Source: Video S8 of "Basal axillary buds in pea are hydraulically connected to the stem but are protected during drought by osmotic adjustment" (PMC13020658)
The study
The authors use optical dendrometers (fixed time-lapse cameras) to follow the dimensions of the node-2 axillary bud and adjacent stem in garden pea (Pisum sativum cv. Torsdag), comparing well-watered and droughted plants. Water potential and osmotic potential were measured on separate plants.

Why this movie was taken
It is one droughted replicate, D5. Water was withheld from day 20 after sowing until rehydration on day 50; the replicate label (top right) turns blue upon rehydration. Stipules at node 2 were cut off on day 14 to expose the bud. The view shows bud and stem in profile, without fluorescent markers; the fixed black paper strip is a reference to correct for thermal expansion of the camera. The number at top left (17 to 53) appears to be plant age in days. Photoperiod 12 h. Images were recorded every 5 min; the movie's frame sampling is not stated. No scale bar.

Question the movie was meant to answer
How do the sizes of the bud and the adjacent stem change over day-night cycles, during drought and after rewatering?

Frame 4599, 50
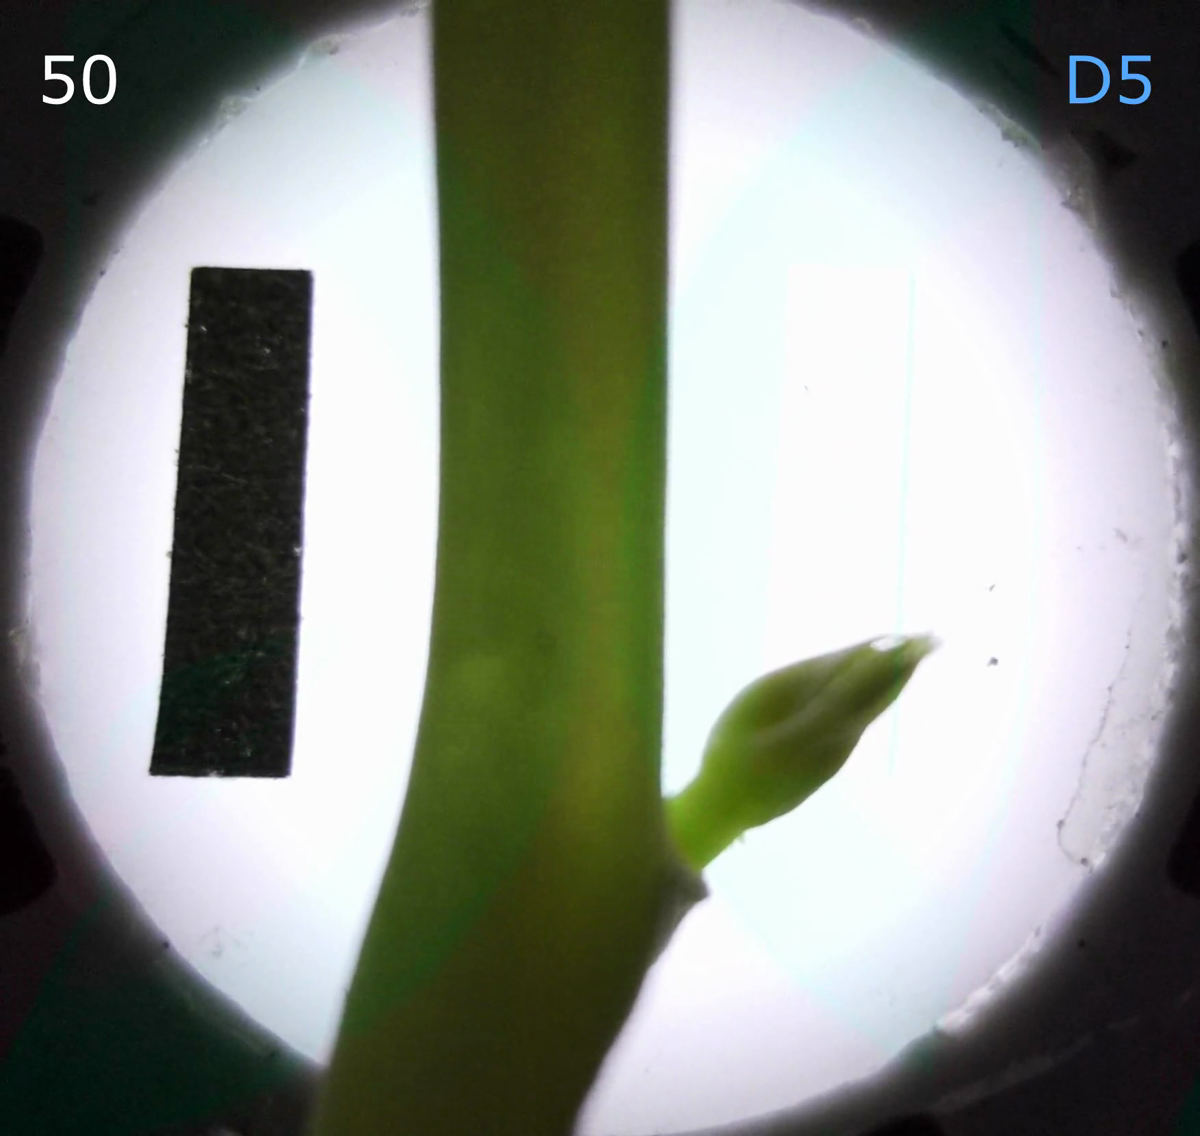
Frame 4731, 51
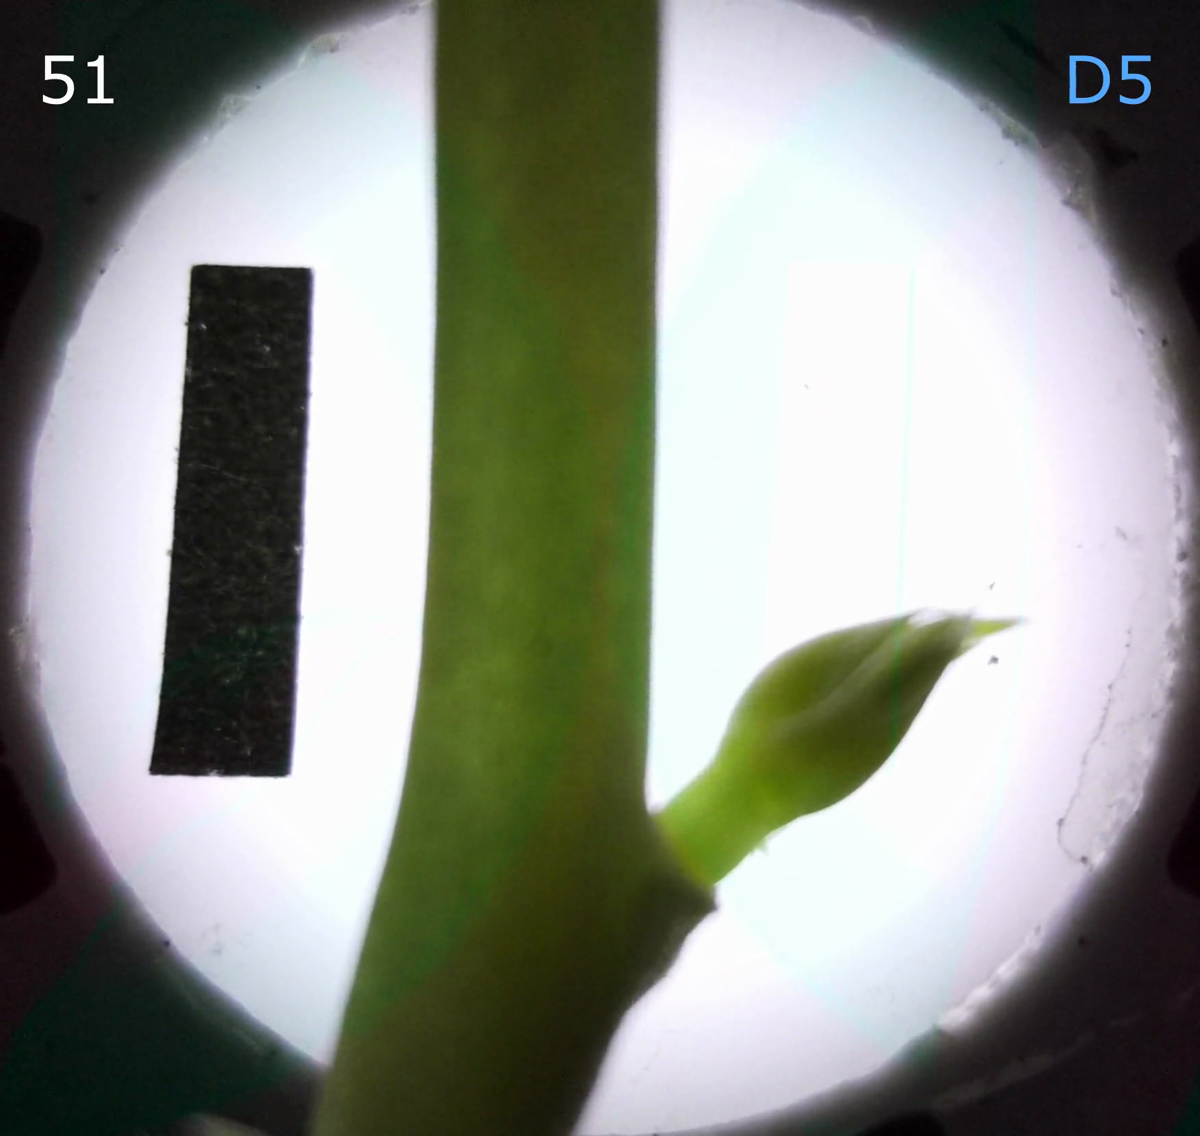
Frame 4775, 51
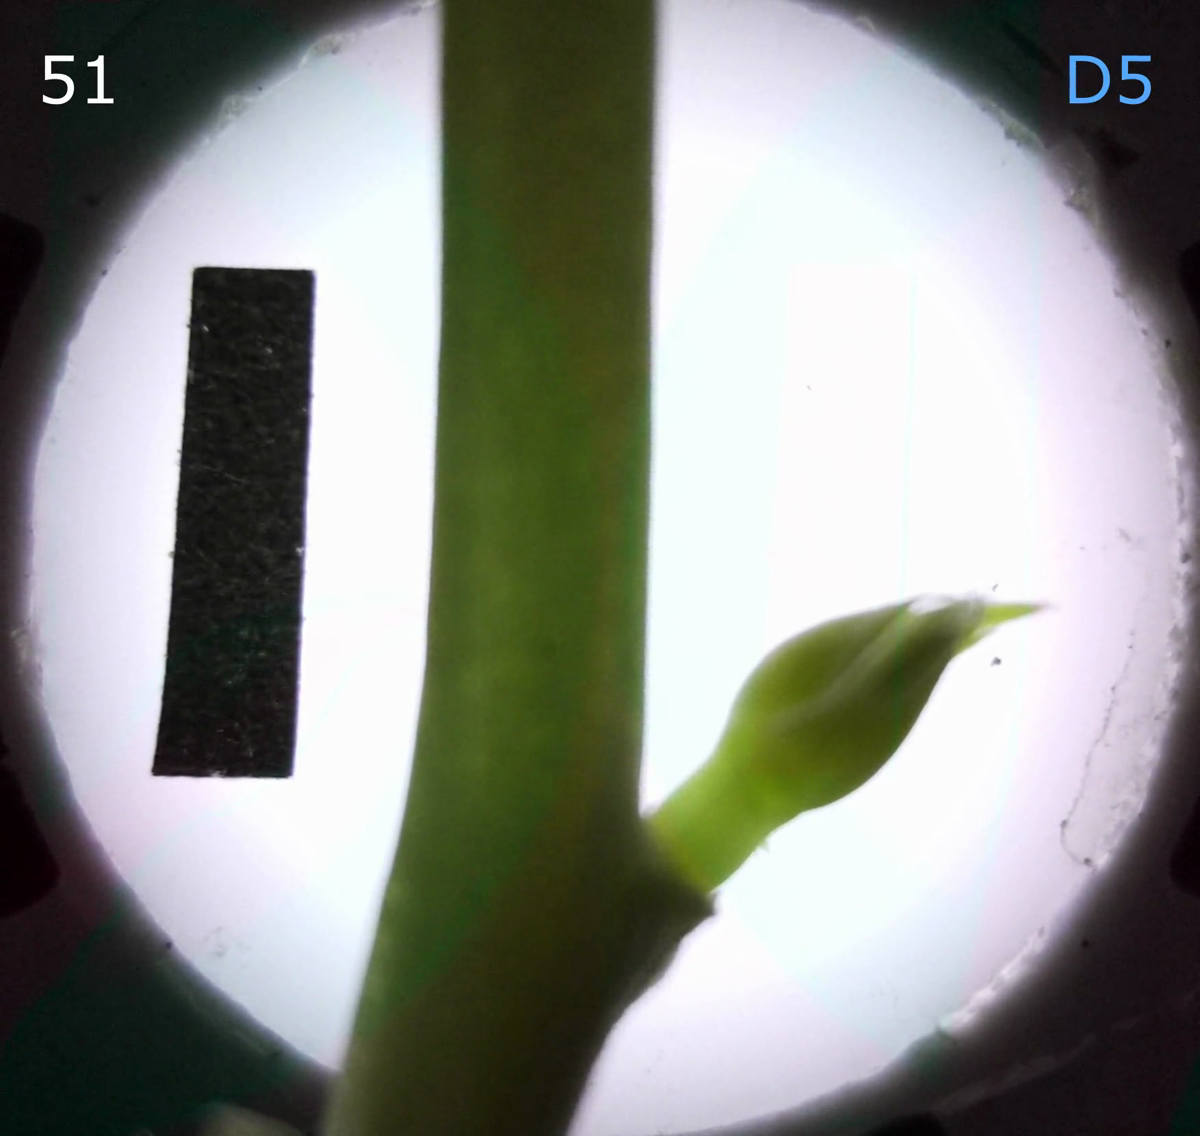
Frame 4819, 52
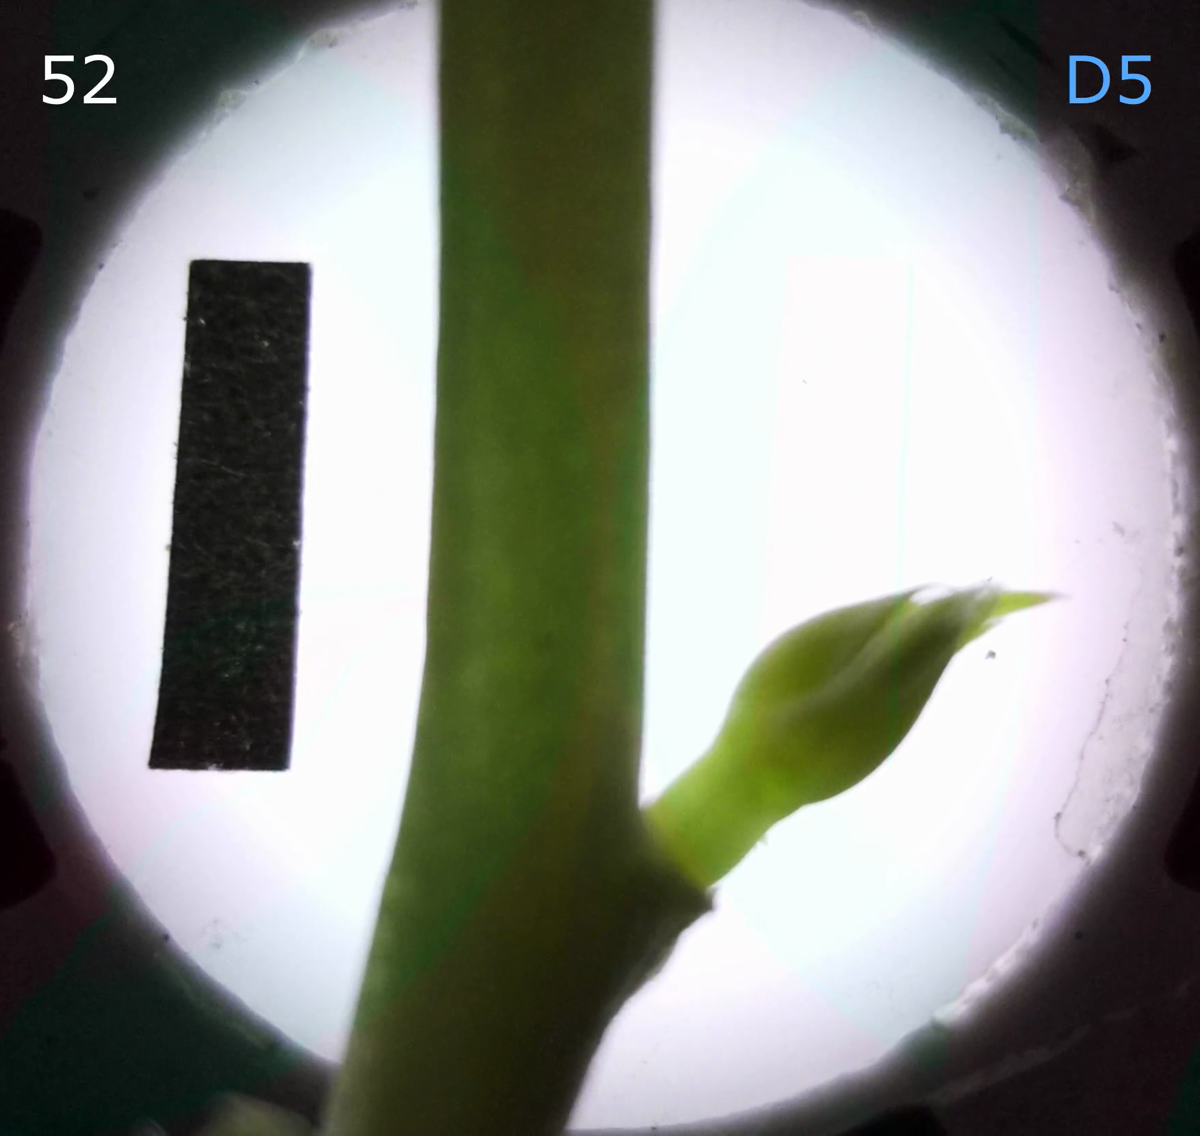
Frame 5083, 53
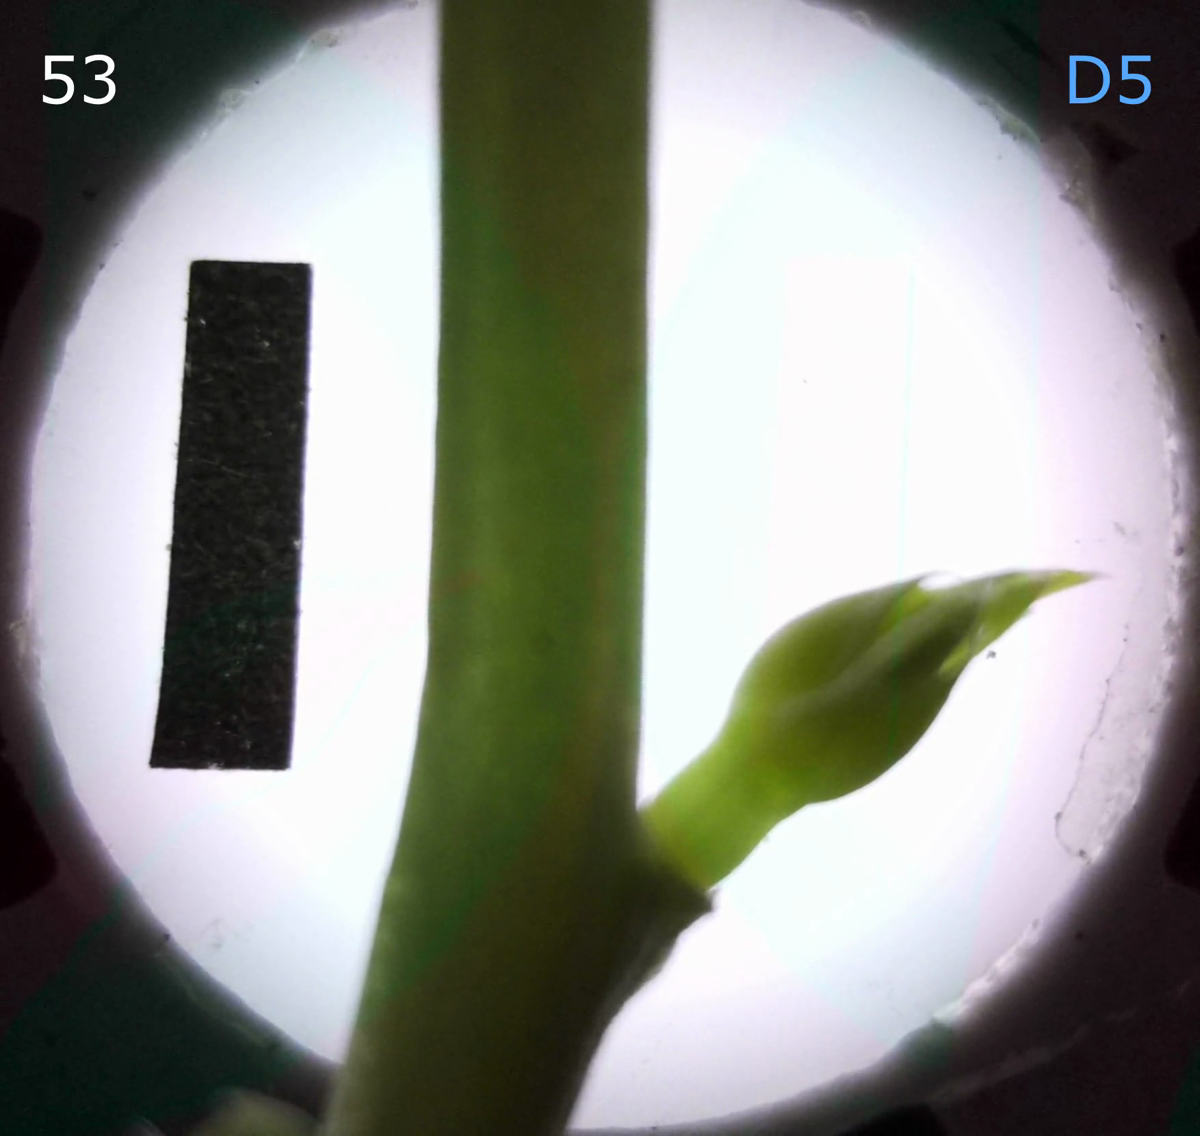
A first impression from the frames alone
Much of the post-rewatering growth occurs in the bud's base. Seen: the short narrow base beneath the leafy part roughly doubles in both length and thickness by eye from 4502 to 5083 and becomes a pale cylinder, whereas the leafy part enlarges proportionally less. This base had thinned during drought while the leafy part scarcely shrank. Inference: the basal internode is the water-sensitive compartment, losing water with the stem and then becoming the main growth zone. Total bud length hides this regional switch. A base that regains hydraulic contact and turgor could act as the gate for outgrowth.

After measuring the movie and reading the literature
Rewatered pea bud lengthens its stalk most
After droughted peas are rewatered, the short stalk of the side bud lengthens proportionally more than its leafy covering in three of the three plants where both could be measured, but one well-watered bud did the same when it grew out, so this looks like ordinary branch growth.

The decisive tests first. A water-sensitive base should thin with the stem in drought: it did not, in 0 of 4 droughted plants (D2-D5). A rewatering effect should be absent in a well-watered bud: it was present in the one opened (W2). Tests of mechanism, sections or regional osmotic potentials, cannot be done from outlines.

A pea axillary bud is a small preformed shoot, a short stalk carrying wrapped leaves. In D5 the stalk lengthens 1.5-1.9-fold after rehydration depending on method, while the leafy envelope lengthens about 1.3-fold. Thickening is not selective: stalk girth rises 1.54-1.57-fold, leafy width up to 1.51-fold. A new inner leaf also emerges. The stalk supplies only 24-36% of the added area. So the observation is half right.

Before rewatering, stalk girth and leafy width in D5 each fall about 2% from frame 3500, whereas the stem falls about 15% from its maximum. The stalk behaves like the protected bud, not the shrinking stem. On rewatering both bud regions widen together, the stalk very slightly faster at first (+7% against +5% at frame 4600), and the stalk goes on thickening from 71 to 98 px while the stem shrinks from 231 to 209. This looks like growth rather than refilling.

Stem swelling hides some stalk and drought shrinkage exposes some, so apparent stalk length changes for optical reasons too. That cannot explain the girth, and D5's stem ends near its pre-watering width. The camera reference is steady. Late landmarks drifted, so 1.5-fold is the safe figure. Rotation towards the camera is untested.

In other plants stalk outpaces leafy length in D2 (1.34 against 1.19) and D3 (1.44 against 1.24). D4 gives 1.62 against 1.68 because an emerging leaf is included, so it does not support the bias; D1 is hidden. That makes three of three decidable droughted plants, from one frame pair each in D2 and D3. W2, never droughted, gives 1.61 against 1.43. Girth runs the other way in D2 and D3.

The paper plots only whole-bud area and whole-bud osmotic potential and finds almost no bud-stem lag early in the experiment. Leaf expansion with internode elongation on bud release is already described in hybrid aspen. What remains is a small quantitative detail: ordinary outgrowth, with a modest bias to the stalk's length. The proposed hydraulic gate is neither shown nor needed.

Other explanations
(1) Base as water-sensitive compartment emptying with the stem and refilling. For: base girth +7% v leafy +5% at frame 4600. Against: base -2% v stem -15% in D5 drought; 0 of 4 droughted plants show base-specific thinning; growth outlasts stem swelling. About 0.05.
(2) Base only emerges from behind the stem or swells into view. For: apparent length does change with stem width. Against: D5 final stem width 205 v 195 px before; girth rises x1.57 and cannot come from uncovering. As the main cause about 0.07.
(3) Base as hydraulic gate. Not testable in outlines. Fig. 3e,f show bud lag of about 0.7-0.8 min with intervals reaching 0, on days 17-24, which gives no sign of an isolated bud then; day 50 was not tested. About 0.03.
(4) Perspective or bud swing. D5 in-plane bud axis 40-44 degrees; out-of-plane unknown. About 0.05.

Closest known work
Nearest: PMC5100014 (opened, passages; hybrid aspen): 'During branching, the tightly packed embryonic leaves expand, the compressed internodes elongate'. Same process; differs in species, trigger and absence of regional time-lapse.
PMC13020658 (source, opened): same movies, whole-bud growth on rewatering; no regional measurement.
PMC10231355 (opened, passages; pea node 2): time-lapse total bud length after decapitation, gibberellin for sustained growth; no region, no drought.
PMC5671643 (opened, passages): review on stem growth and bud inhibition; no bud-region data.
What is left as new: only the numbers for base v envelope elongation in rewatered pea buds. Seven searches showed no such measurement in titles and openings; older non-open literature was not searched.

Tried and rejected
Correction to my first version: I had compared base length with leafy width and called D2 unbiased and D4 biased. Measuring leafy length reverses both: D2 shows a mild bias, D4 cannot be decided. Minimum width along a per-frame axis as a drought signal: rejected, it depends on axis angle and on how much base the stem covers; fixed-angle outlines used instead. Texture tracking of the leafy ridge: points slid, only end landmarks kept. First outline script returned nothing and was rerun lighter. Maximum widths in D2-D4 may include the underside scale leaf. W2 leafy width (112 to about 144 px) is limited by the sampled window, so W2 girth v width is not used as evidence.

